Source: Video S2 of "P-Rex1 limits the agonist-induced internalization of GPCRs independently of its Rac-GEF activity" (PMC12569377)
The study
The authors ask whether P-Rex1, a protein known for activating the small GTPase Rac downstream of G protein-coupled receptors, also has a role in the trafficking of these receptors. They use cultured cell lines with altered P-Rex1 levels, fluorescence imaging and biochemistry.

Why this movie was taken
It is the comparison movie without mCherry-P-Rex1, paired with another movie of cells expressing it. HEK293 cells stably expressing the sphingosine 1-phosphate receptor S1PR1 fused to GFP (green, reports where the receptor is) were serum-starved and filmed live by widefield fluorescence at 37°C. The medium was gently replaced during filming with medium containing 100 nM of the agonist S1P; the addition is marked by a flash in the movie. Single green panel; one frame every 30 s for about 45 min. No clock or scale bar is visible in the frames supplied. Whether these cells were mock-transfected or simply untransfected is not stated.

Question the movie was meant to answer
Where in the cells is the S1PR1-GFP signal, and does its distribution change after S1P is added, and if so how and when?

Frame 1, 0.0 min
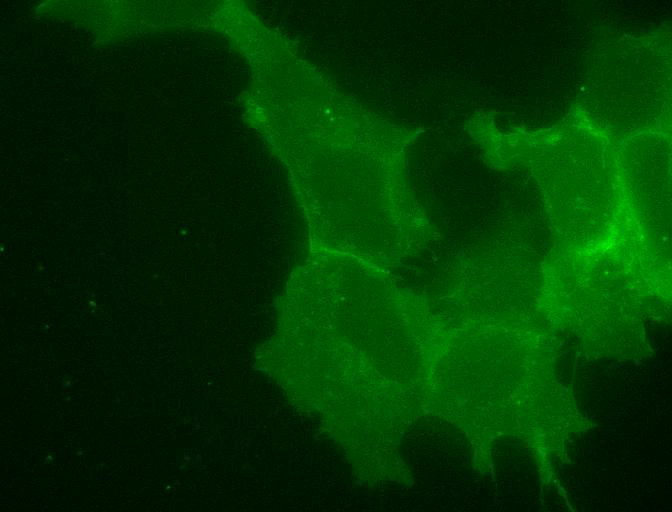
These HEK293 cells carry S1PR1, a Gi-coupled receptor for the lipid S1P, fused to GFP, so the signal reports where the receptor sits. In other work, agonist-bound S1PR1 activates Gi, is phosphorylated by GRK2, recruits β-arrestin and enters the cell largely through clathrin-coated pits. It then passes through endosomes to be recycled or degraded. Serum contains S1P, so starvation should remove most of the agonist and let receptor accumulate at the surface. The experiment will add S1P and ask whether the receptor leaves the membrane when no mCherry-P-Rex1 is expressed, giving the baseline for the paired movie.

No addition flash has appeared, so this is presumably the resting state, and the receptor looks mainly surface-resident. It outlines cell borders, is strongest where neighbours touch and two membranes are seen edge-on, and extends into spiky margins, folded edges and thin retraction-fibre-like processes. The even haze over the cell bodies probably comes largely from upper and lower membranes, which widefield cannot separate from cytoplasm, while nuclear regions are dimmer. Only a few intracellular-looking puncta are present, perhaps vesicles from basal turnover or biosynthetic traffic. The cells are spread and attached, and expression differs modestly between them.

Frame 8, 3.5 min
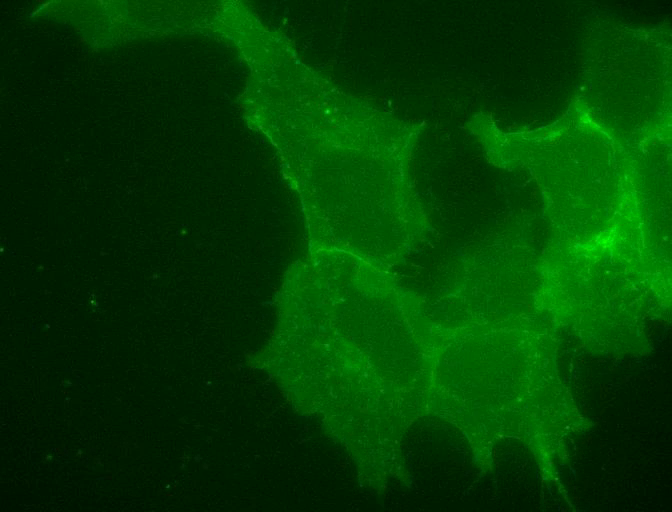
S1P reaches the cells at 2.0 min, marked by the one-frame flash, and the first response is at the cell surface. Before it, S1PR1 keeps its resting pattern of contacts, margins and a few puncta. By 3.0-3.5 min the upper cell's free margin brightens and becomes beaded, with small protrusions. Beside its contact with the cell below, a rounded patch rises to about a quarter above that cell's surrounding signal. The patch is probably a membrane flap or fold lying over its neighbour, where stacked membranes add their receptor. Fine, thread-like folds stay visible in the right-hand group. In other cells, S1PR1 signals through Gi to Rac and cortical actin within minutes, which could produce such ruffling, but fluid shear during medium exchange could contribute, and a faint start of the patch is already visible just before the flash.

S1PR1-GFP still marks cell contacts and edges, and the contact between the two left-hand cells is as strong as at the start. Slightly more puncta stand out in the lower-left cell (about 28, against about 20 before addition) and the upper cell. They may be receptor clusters in coated pits or early vesicles, but widefield cannot separate these from surface folds.

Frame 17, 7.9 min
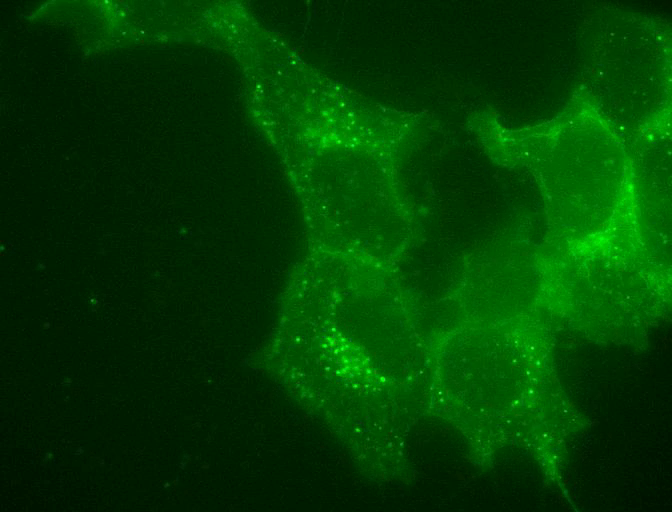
S1PR1 is now moving from the cell surface into endosomes, starting about 2 min after S1P. Fine puncta multiply across the two left-hand cells from 4.0 min, rising from roughly 15-30 to 55-75 per cell by 7.9 min. From about 6 min they become brighter and gather beside the nucleus. The lower-right cell responds at the same pace, with a line of puncta forming along one side of its nucleus by 6-8 min. Meanwhile the upper cell's free margin, brightest at about 5 min, fades, and the receptor line along the contact between the two left-hand cells loses about a quarter of its contrast and breaks into beads. A slow focus drift away from the glass adds to the softening of margins. The sparse puncta at 3.5 min were therefore more likely early internalisation than surface folds.

The timing fits agonist-driven, β-arrestin- and clathrin-dependent uptake known from other work. Coated vesicles are too small to resolve, so the brighter spots are probably early endosomes that fuse and are carried inward along microtubules. Internalisation is incomplete: haze over the cell bodies has hardly dropped, edges remain, and the brighter right-hand cells keep strong contact signal with only a modest gain in puncta, perhaps because they are thicker or hold more receptor. Uptake therefore proceeds readily without mCherry-P-Rex1.

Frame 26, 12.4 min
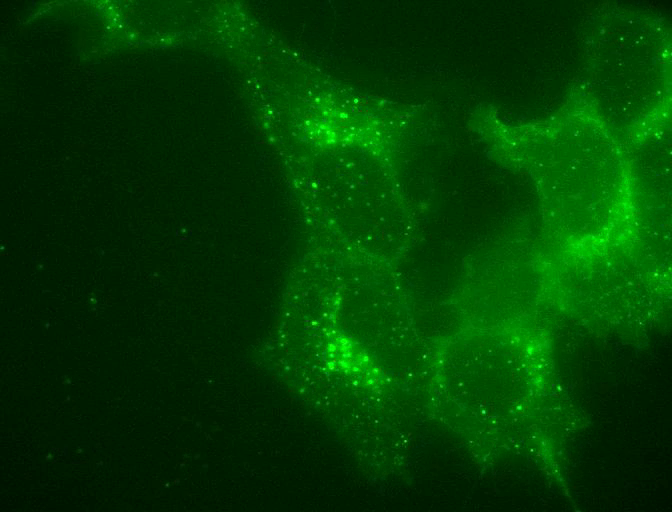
The cells are now consolidating internalised S1PR1 into larger, brighter endosomes beside the nucleus. In the lower-left cell the perinuclear puncta become a tight cluster of bigger spots, the upper cell's juxtanuclear group brightens, and the lower-right cell builds a column of bright puncta along one nuclear border. Puncta are still being added around these clusters until about 10-12 min. Homotypic fusion of early endosomes and dynein-driven transport toward the microtubule-organising centre probably explain this, but without markers, early, recycling and late endosomes cannot be told apart.

Receptor is still leaving the surface. The contact between the two left-hand cells falls to about half its starting contrast by 8.4 min and to between a third and a half by 10-12 min. Focus is reset toward the glass at 9.4 min, close to where it was before S1P, yet the contact does not come back, so this loss is real. Small puncta over the upper cell's nucleus increase from about 8 min and stand out after the reset, presumably vesicles between the nucleus and the glass rather than inside.

The brighter right-hand cells lose their sharp threads and gain fine puncta while keeping strong contact signal, so they respond too, but less completely. No net return of receptor to the surface is evident yet.

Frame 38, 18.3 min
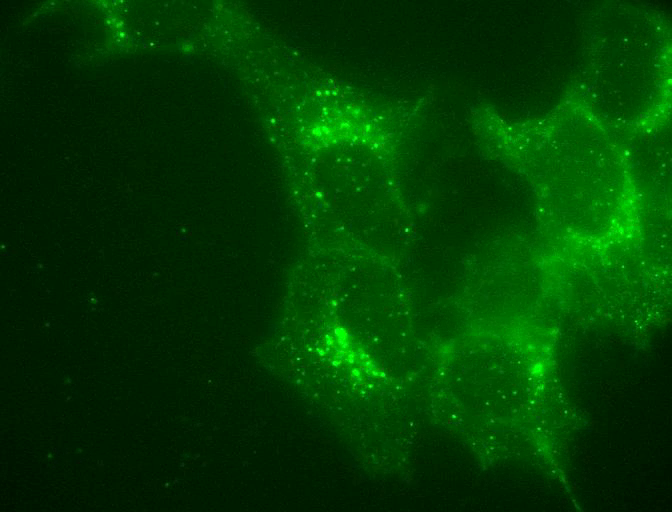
S1PR1 is now mostly being concentrated within the endosomal system rather than spreading into many new vesicles. In the lower-left cell, outlying puncta thin out, the arm of vesicles along the nucleus shortens, and the cluster packs into larger, partly merged spots, reaching its greatest brightness at about 18 min. The upper cell's juxtanuclear group also tightens as puncta along its outer margin become sparser. In the lower-right cell, part of the column beside the nucleus condenses into a bright clump from about 15 min. Continued inward transport with fusion or tight clustering would explain this; widefield cannot separate the two. Focus is steady over this interval, so the packing is not an optical effect.

The right-hand cells follow more slowly: their haze declines by a few per cent, nuclear regions look darker, and puncta emerge in the lobe and around the nucleus, though contact signal persists.

The contact between the two left-hand cells stays faint, at about a third of its starting contrast, so there is no sign of receptor returning to it and the endosomal pool remains dominant.

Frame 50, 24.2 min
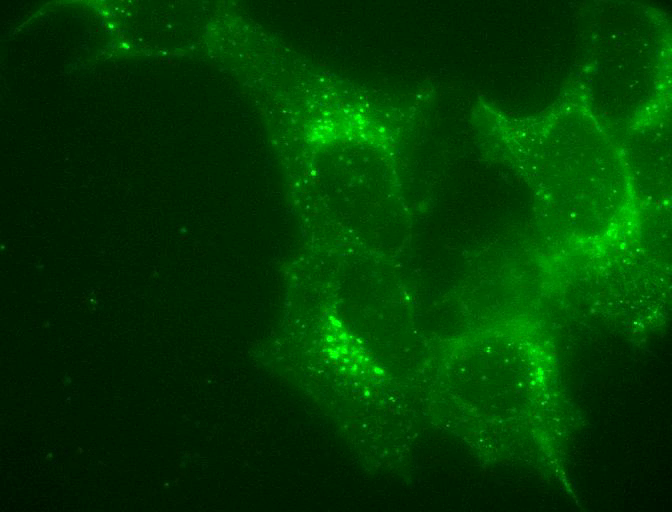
S1PR1 stays concentrated in juxtanuclear endosomes, and the system is close to a plateau, with vesicles being rearranged rather than a new wave of uptake. In the lower-left cell, small puncta flanking the cluster thin out, and by 21-24 min it consists of fewer small spots and more large, separate ones along the nucleus. Endosome fusion and maturation would produce this, though tight docking of vesicles would look the same. The upper cell keeps its dense juxtanuclear cap. In the lower-right cell, the bright clump loosens into a column of puncta beside the nucleus, so it was probably a cluster of docked vesicles rather than one fused compartment.

The contact between the two left-hand cells stays faint, so no net recycling to it is evident. Focus begins to move up from the glass near the end of this interval, which probably sharpens edges on the right-hand lobe and the uppermost cell at 24 min. The right-hand cells still gain puncta and hold contact signal alongside them, so uptake there is slower and remains partial. Balanced uptake and recycling could also maintain this steady distribution.

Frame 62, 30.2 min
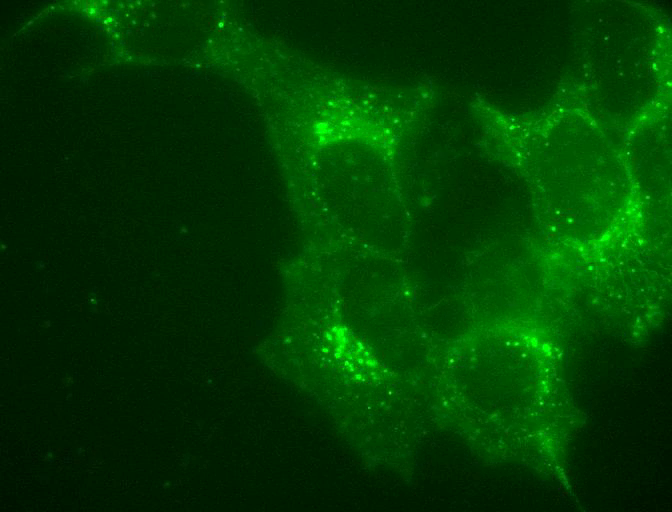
S1PR1 remains mostly in juxtanuclear endosomes, and little new redistribution can be shown. The apparent loss of vesicles from over the nuclei between 24 and 30 min, in the upper and lower-right cells alike, goes with a rise of the focal plane away from the glass, so vesicles under the nuclei and in the thin outer cytoplasm probably dropped out of view rather than moved inward. The lower-right cell's vesicle column, already beside its nucleus earlier, now reads as a bright arc reaching round its upper border; some local gathering is possible, but the higher plane alone could reveal it.

The lower-left cell keeps its compact cluster, whose spots rearrange without dispersing, and the upper cell's cap gains a brighter clump at one end. In the right-hand cells, the bright crescent between nucleus and neighbours turns from smooth, thread-like membrane into densely packed puncta at nearly the same total signal. Receptor there is therefore probably moving into endosomes too, about 15-20 min later than in the left-hand cells, although the contact line remains and the change of plane sharpens these spots.

The contact between the two left-hand cells stays a faint, beaded line, so net recycling is not evident. The persistent endosomal pool fits slow recycling, retention or delayed degradation, which this label cannot distinguish.

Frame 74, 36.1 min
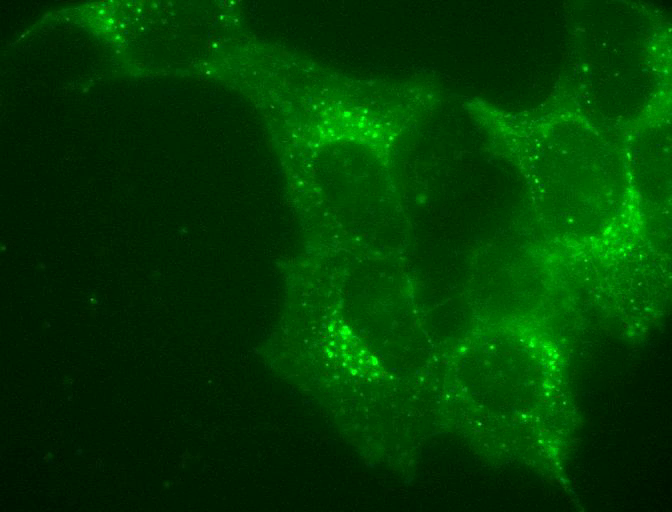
S1PR1 stays in a juxtanuclear endosomal pool 34 min after S1P, and the changes are mostly redistribution within that pool. Focus is steady again, so they are probably real. In the lower-left cell the cluster keeps its place but resolves into more distinct, rounded spots by 35-36 min, as expected of enlarged, maturing endosomes, and its signal above the surrounding cytoplasm slips by about 15% over these 6 min. The upper cell's bright end clump loosens within a few minutes into separate puncta, and more vesicles lie along its outer flank at 35-36 min. That clump was therefore probably docked vesicles rather than one fused compartment. The outward spread could be recycling traffic, but no matching gain at the surface follows: the contact between the two left-hand cells stays faint.

The lower-right cell's perinuclear arc is at its brightest around 34 min. The cell at the upper left, as more of it moves into view, shows the same arrangement, a dense cluster of bright vesicles on one side of its nucleus. In the right-hand cells, puncta line the nuclear border and the contact looks more beaded by 36 min, suggesting slow continued uptake, yet receptor persists there. Without mCherry-P-Rex1, internalisation is thus sustained but uneven in pace between cells.

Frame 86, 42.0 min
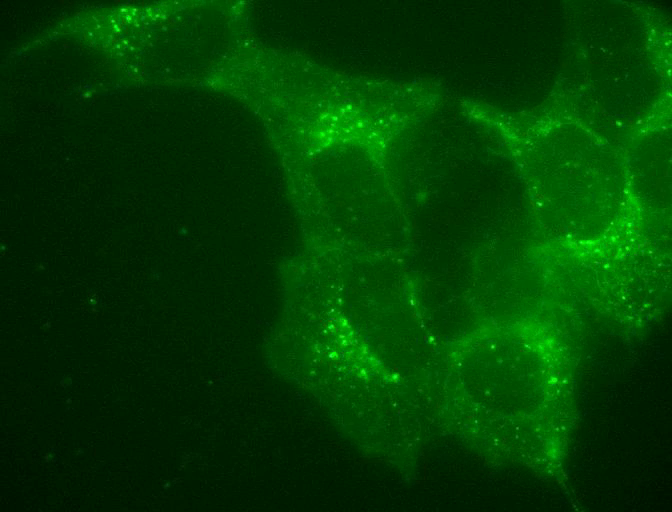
S1PR1 remains largely endosomal 40 min after S1P, but the juxtanuclear clusters are now loosening. In the lower-left cell, the compact cluster stretches along the nucleus: vesicles reach its lower tip by about 40 min, and the large spots look smaller and less bright by 42 min. The lower-right cell's arc fades over the same minutes, losing about a third of its punctate signal between 36 and 42 min. The upper cell keeps its cap while the puncta on its outer flank disappear, so the outward spread seen at 35-36 min was temporary. Focus on the glass stays steady, so a general focus shift does not explain this. Vesicles dispersing along microtubules, endosomes dividing or sorting cargo, or slow degradation of receptor could.

From about 40 min the lower-left cell's edge facing the dim neighbour brightens and carries a few bright spots. Some receptor may be returning to this stretch of surface, but a fold seen edge-on or vesicles lying under the membrane would look the same, and the contact between the two left-hand cells stays faint.

The right-hand cells hold many puncta in the crescent below the nucleus, and their contact line weakens while remaining visible. Without mCherry-P-Rex1, internalisation therefore persists, with no clear net recovery at the surface.

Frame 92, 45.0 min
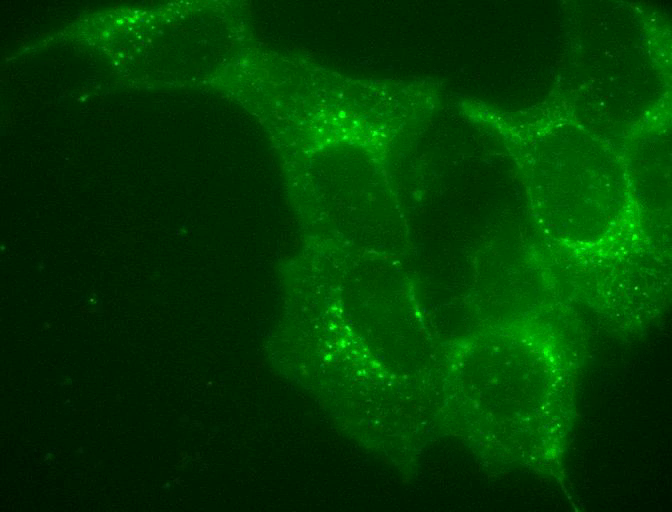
S1PR1 ends the movie still mainly in juxtanuclear endosomes, in looser clusters than at their peak, and without bulk return to the surface. In the lower-left cell, the bright spot at the cluster's lower tip is gone by about 43 min and the pool becomes more loosely spaced, so its elongation was partly vesicle movement. The upper cell's cap likewise thins into fewer, more separate spots. The lower-right cell's perinuclear arc stays dim and ends as a line of small puncta, so its fading by 42 min was not a brief blur.

Along the lower-left cell's edge facing the dim neighbour, one spot travels up to another between 42 and 43.5 min, and a single spot remains from 44 min. This looks like vesicle transport followed by docking or fusion. The edge itself stays brighter than before 40 min, which leaves room for some local recycling without showing it.

The left-hand contact stays faint and the right-hand cells keep contact signal. Without mCherry-P-Rex1, S1P is therefore followed by sustained internalisation that differs in pace between cells. In other HEK293 cells, S1P brought S1PR1 into contact with the early-endosome protein Rab5 but hardly with Rab7 over 30 min, which was read as recycling through early endosomes (PMC6294635). Whether the receptor here is retained, cycling or slowly degraded remains open.

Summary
S1PR1 is a Gi-coupled receptor that, in other work, is phosphorylated and bound by β-arrestin after agonist binding, then enters the cell largely through clathrin-coated pits. At 0 min S1PR1-GFP marks cell contacts, spiky margins and diffuse surface haze, with few puncta. S1P was added at 2.0 min, where the flash occurs, and by 3.5 min a free margin had brightened and a few more puncta stood out. From 4 min puncta multiplied, probably as early endosomes, while the contact between the two left-hand cells became beaded, fell to half its contrast by 8.4 min and to about a third by 13 min. From 6 to 18 min the puncta gathered into brighter juxtanuclear clusters, probably by inward microtubule transport with fusion or docking; the lower-right cell did this along one side of its nucleus at a similar pace. From about 18 to 24 min the pool was near a plateau. After about 35 min, at steady focus, the clusters loosened and dimmed in the lower-left and lower-right cells, without clear bulk return to the surface.

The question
S1PR1-GFP starts mainly at the cell surface (0 min) and, after S1P at 2.0 min, redistributes into intracellular puncta: first clear increase about 2 min after addition (4 min), many puncta by 6 min after it (7.9 min). These gather beside the nucleus by 8-18 min and persist to 45 min. The movie answers the question clearly for the left-hand and lower-right cells. For the right-hand cells the answer is partial: uptake is slower, and contact signal and haze remain alongside their puncta. Focus drifted between 3 and 9 min, was reset at 9.4 min, and rose again between about 22 and 30 min, so vesicles vanishing from over nuclei at 24-30 min should not be read as transport; the contact loss holds at matched focus. Widefield cannot quantify surface loss. The pattern was stable for the 2 min before the flash, but without a vehicle control the movie alone cannot prove that S1P is the cause. In the paired movie, the mCherry-positive cell shows few new vesicles after the flash while neighbours without visible mCherry form many, in line with an effect of P-Rex1, though that is one cell.

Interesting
Neighbouring cells differ in the extent and pace of internalisation. The brighter right-hand cells keep contact signal, and their perinuclear crescent fills with puncta only from about 20 to 30 min, perhaps because abundant receptor saturates GRK2 or β-arrestin, or because they are thicker. The difference is fairly certain, its cause is not, and the late focus change exaggerates the puncta. Surface antibody labelling by flow cytometry, binned by GFP level, would test it.

The lower-left cell's endosomal pool stays on one side of its nucleus for over 35 min, but its signal above the surrounding cytoplasm falls by about 40% from 18 to 45 min while haze and contact do not gain. Dispersal, slow degradation or local bleaching could each explain this. It may be anchored near the microtubule-organising centre. In T cells, S1PR1 taken up over 1 h with 100 nM S1P overlapped an early-endosome marker but not Rab4 (PMC3865155). Position is clear, identity unknown. Pericentrin, Rab5, Rab7 and Rab11 markers, nocodazole and agonist washout would help.

The lower-right cell fills in one of the concave arches in its margin between 0 and 24 min, and several spiky margins become smoother. This could reflect Gi- and Rac-dependent protrusion, but ordinary motility, medium exchange or focus could contribute. Confidence is low to moderate. Confocal imaging with a membrane marker, vehicle addition, and pertussis toxin or Rac inhibition would separate these.

